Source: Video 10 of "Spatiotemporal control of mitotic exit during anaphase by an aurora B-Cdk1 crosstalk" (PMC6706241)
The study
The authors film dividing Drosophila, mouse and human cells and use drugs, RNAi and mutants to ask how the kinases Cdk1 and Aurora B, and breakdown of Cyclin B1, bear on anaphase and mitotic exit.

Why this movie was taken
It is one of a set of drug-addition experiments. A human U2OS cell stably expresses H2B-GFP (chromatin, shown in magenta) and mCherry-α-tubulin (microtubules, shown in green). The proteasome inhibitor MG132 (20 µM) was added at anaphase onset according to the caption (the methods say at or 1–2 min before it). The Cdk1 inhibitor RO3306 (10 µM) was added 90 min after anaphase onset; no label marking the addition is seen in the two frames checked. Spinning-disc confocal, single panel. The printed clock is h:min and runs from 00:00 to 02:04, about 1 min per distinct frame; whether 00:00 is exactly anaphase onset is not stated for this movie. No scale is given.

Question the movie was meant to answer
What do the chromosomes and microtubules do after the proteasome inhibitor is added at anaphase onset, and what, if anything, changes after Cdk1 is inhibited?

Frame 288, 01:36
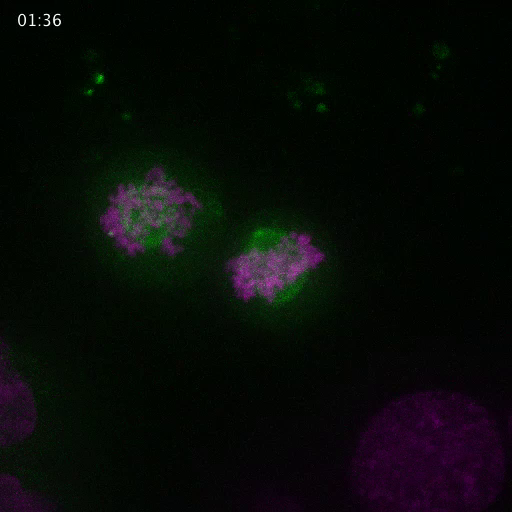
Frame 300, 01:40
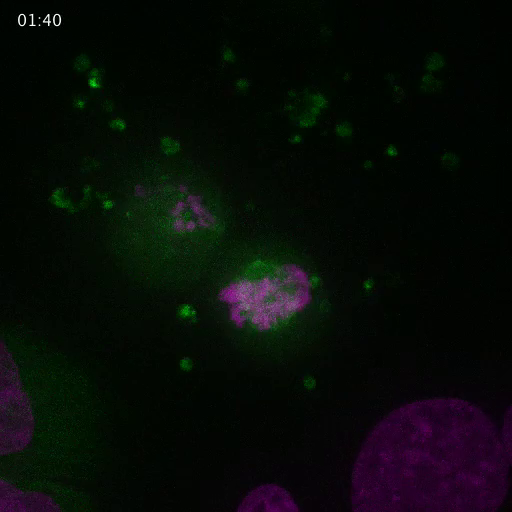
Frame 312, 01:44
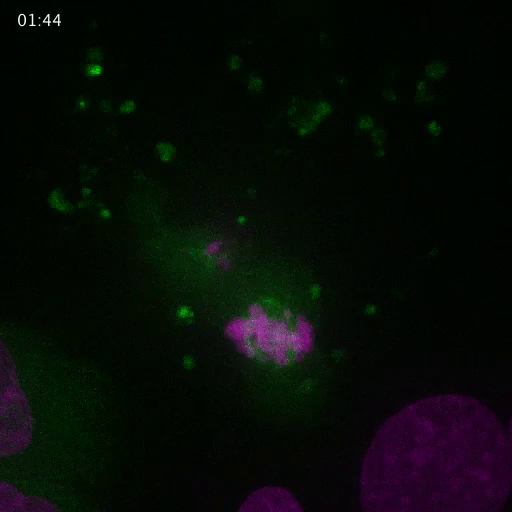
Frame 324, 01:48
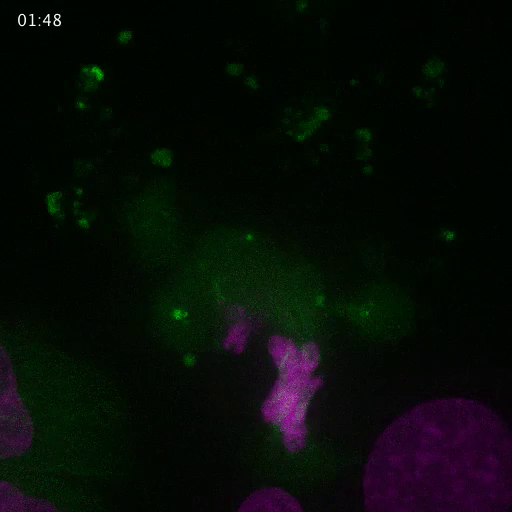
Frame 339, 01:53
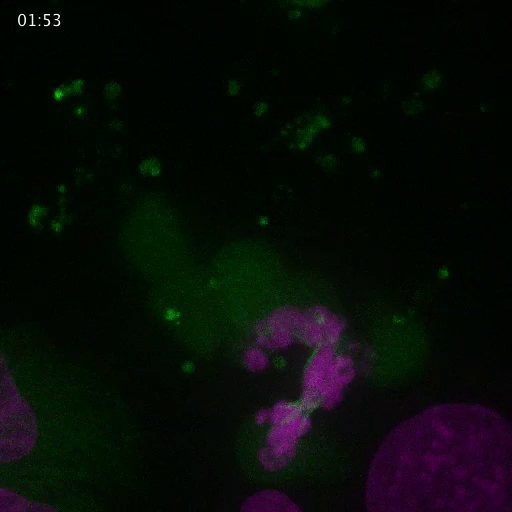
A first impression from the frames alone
A second anaphase-like stretch of chromatids that have no sisters left to part. Seen: the chromosome band lies across the fibres at 01:44, then becomes a long, waisted mass along parallel tubulin bundles by 01:48, and is pinched by 01:53. Inference: antiparallel sliding and bundling released by Cdk1 inhibition can pull a plate apart without any cohesin cleavage, so the late anaphase machinery may be repeatable in one cell. Merotelic attachments would make the chromatin stretch rather than split cleanly. Cortical squeezing and rotation of the band are alternatives.

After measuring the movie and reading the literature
Cell narrows, then its chromosomes stretch and pinch
In one cell held in anaphase and then given a drug that forces it out of division, the cell outline narrowed around one daughter's spindle a few minutes before its already-separated chromosomes spread along the fibres and were pinched, which suggests, but does not prove, untimely cell cleavage rather than a clean second separation.

The tests that would settle the cause, blocking myosin during RO3306 addition and following marked poles in 3D, cannot be run here, and the order of events rests on 1 measurable daughter of 1 cell.

After the proteasome inhibitor, each of the two separated chromatid sets builds a new spindle, as the Fig. 4a legend says for this treatment. About 14-18 min after the stated time of Cdk1 inhibition, the lower daughter's band of chromatids, lying across the fibres, becomes a long mass parallel to them. That observation is confirmed. From 01:44 to 01:48 the chromatin goes from 76 to 56 px across the fibres and from 51 to 90 px along them, with no splice or global focus change. The band's axis turns about 84 degrees and the fibres about 30, which speaks against rotation in the plane. Tilt is not excluded: in-plane H2B rises 41% between frames 315 and 324.

The order of events favours the cortex. From 01:42 to 01:45 the tubulin-filled cell outline at the spindle falls from 125 to 77 px, and the spindle narrows from 57 to 45 px, while chromatin length (46-48 px) and background-subtracted spindle length (62-63 px) hold. A cruder spindle profile rose earlier, but it included cytosol. From 01:46 both lengthen, the spindle by about 57%. The spindle then lies in a neck between two cytoplasmic lobes while other lobes form elsewhere. No gap opens in the middle; the mass is waisted and ends in lobes joined by midbody-like bundles. Misplaced cytokinesis, released by loss of the Cdk1 activity that restrains furrowing, is the simplest account. It is inference: no membrane or myosin marker was filmed.

A second anaphase B is not excluded. The spindle does elongate, and in the fly counterpart (Video 9) scattered chromatids go to two ends after RO3306. Poles and kinetochores are not visible. Chromatin also elongates along its fibres without Cdk1 inhibition in Video 6, though 0 of 3 arrested movies showed pinching into lobes in the frames sampled.

A correction: after about 01:50 the long '?' shape also contains the upper daughter's chromatin, which leaves the plane from about 01:38 and returns.

The source paper prints this stage in the last panel of Fig. 4c but, in the passages read, describes only decondensation and mitotic exit. Furrowing on Cdk1 inhibition and separated chromatids under high Cdk1 are both known. What is left is a new setting for known behaviour.

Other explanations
1. A true second anaphase B (antiparallel sliding stretches the plate; constriction follows), about 20%. For: spindle lengthening, parallel bundles ending as midbody-like pieces, Video 9 chromatids going to two ends after RO3306. Against: narrowing comes first at constant spindle length; no clean split; poles not resolved.
2. Anaphase A-like movement of single chromatids to both poles with merotelic ones left in the middle, about 7%. Against: no build-up at the ends with a thinned centre before the waist. Kinetochores not marked, so not tested.
3. Tilt, rotation or depth change of plate and spindle in a moving cell, about 12%. For: 41% change in in-plane H2B, the mass moves about 55 px from 312 to 324, the upper daughter leaves the plane at the same time. Against: in-plane band axis turned about 84 deg but fibres about 30.
4. Entry of the upper daughter's chromatin as the cause of the lengthening: about 3% for 309-327, a definite contributor after about 330.
5. Global focus shift or splice: not supported for these frames.

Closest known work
Nearest opened: PMC6706241 (source, passages and Fig. 4): same cell and picture; the stretching is shown but not described in the passages read.
PMC5177604 (opened, passages): says Cdk1 inhibits cytokinesis before anaphase, citing Niiya 2005 and Potapova 2006. Same: contractility released when Cdk1 falls. Different: no plate of single chromatids after anaphase arrest.
PMC3969274 (Rattani 2014; opened, passages): nondegradable cyclin B plus Cdk1-resistant separase. Same: separated chromatids while Cdk1 stays high. Different: mouse oocytes and zygotes; the passages do not follow such cells into later Cdk1 inhibition.
Oliveira et al. 2010 (not found in the open collection, not opened; title seen in a check as 'Cohesin cleavage and Cdk inhibition trigger formation of daughter nuclei'; content from memory, a lead only): artificially separated fly chromatids segregate when Cdk is then inhibited. Probably the closest precedent for the novel reading.
Potapova 2006, Niiya 2005: not opened; known through checks.
PMC3149067 (abstract only): chromatids scatter in extended metaphase arrest.
PMC10003635 (opened): review; the passages shown have nothing on this experiment.
Left as new: only the setting and the order of events (narrowing, then stretch) in one daughter.

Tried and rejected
Rigid in-plane rotation: not supported by band against fibre axes. Splice or global refocusing: not supported. A half-maximum spindle-length profile in a check gave rises from 306 on (91 to 170 px by 321), which would put lengthening at the same time as narrowing; it ran into the cytosolic lobes, so the background-subtracted measure in a check was used, and the order for the spindle rests on that choice. The chromatin length order does not depend on it. Spindle values at 333 and later are fragments and were dropped. Frames after about 330 were dropped for the lower daughter. Elongation as a specific sign of Cdk1 inhibition: rejected. Cytoplasmic fusion of the daughters: the tubulin dip becomes shallow by 303-312, but the first cleavage may never have finished; no claim. Chromatin fraction per final lobe: rejected, the main mass holds both daughters.

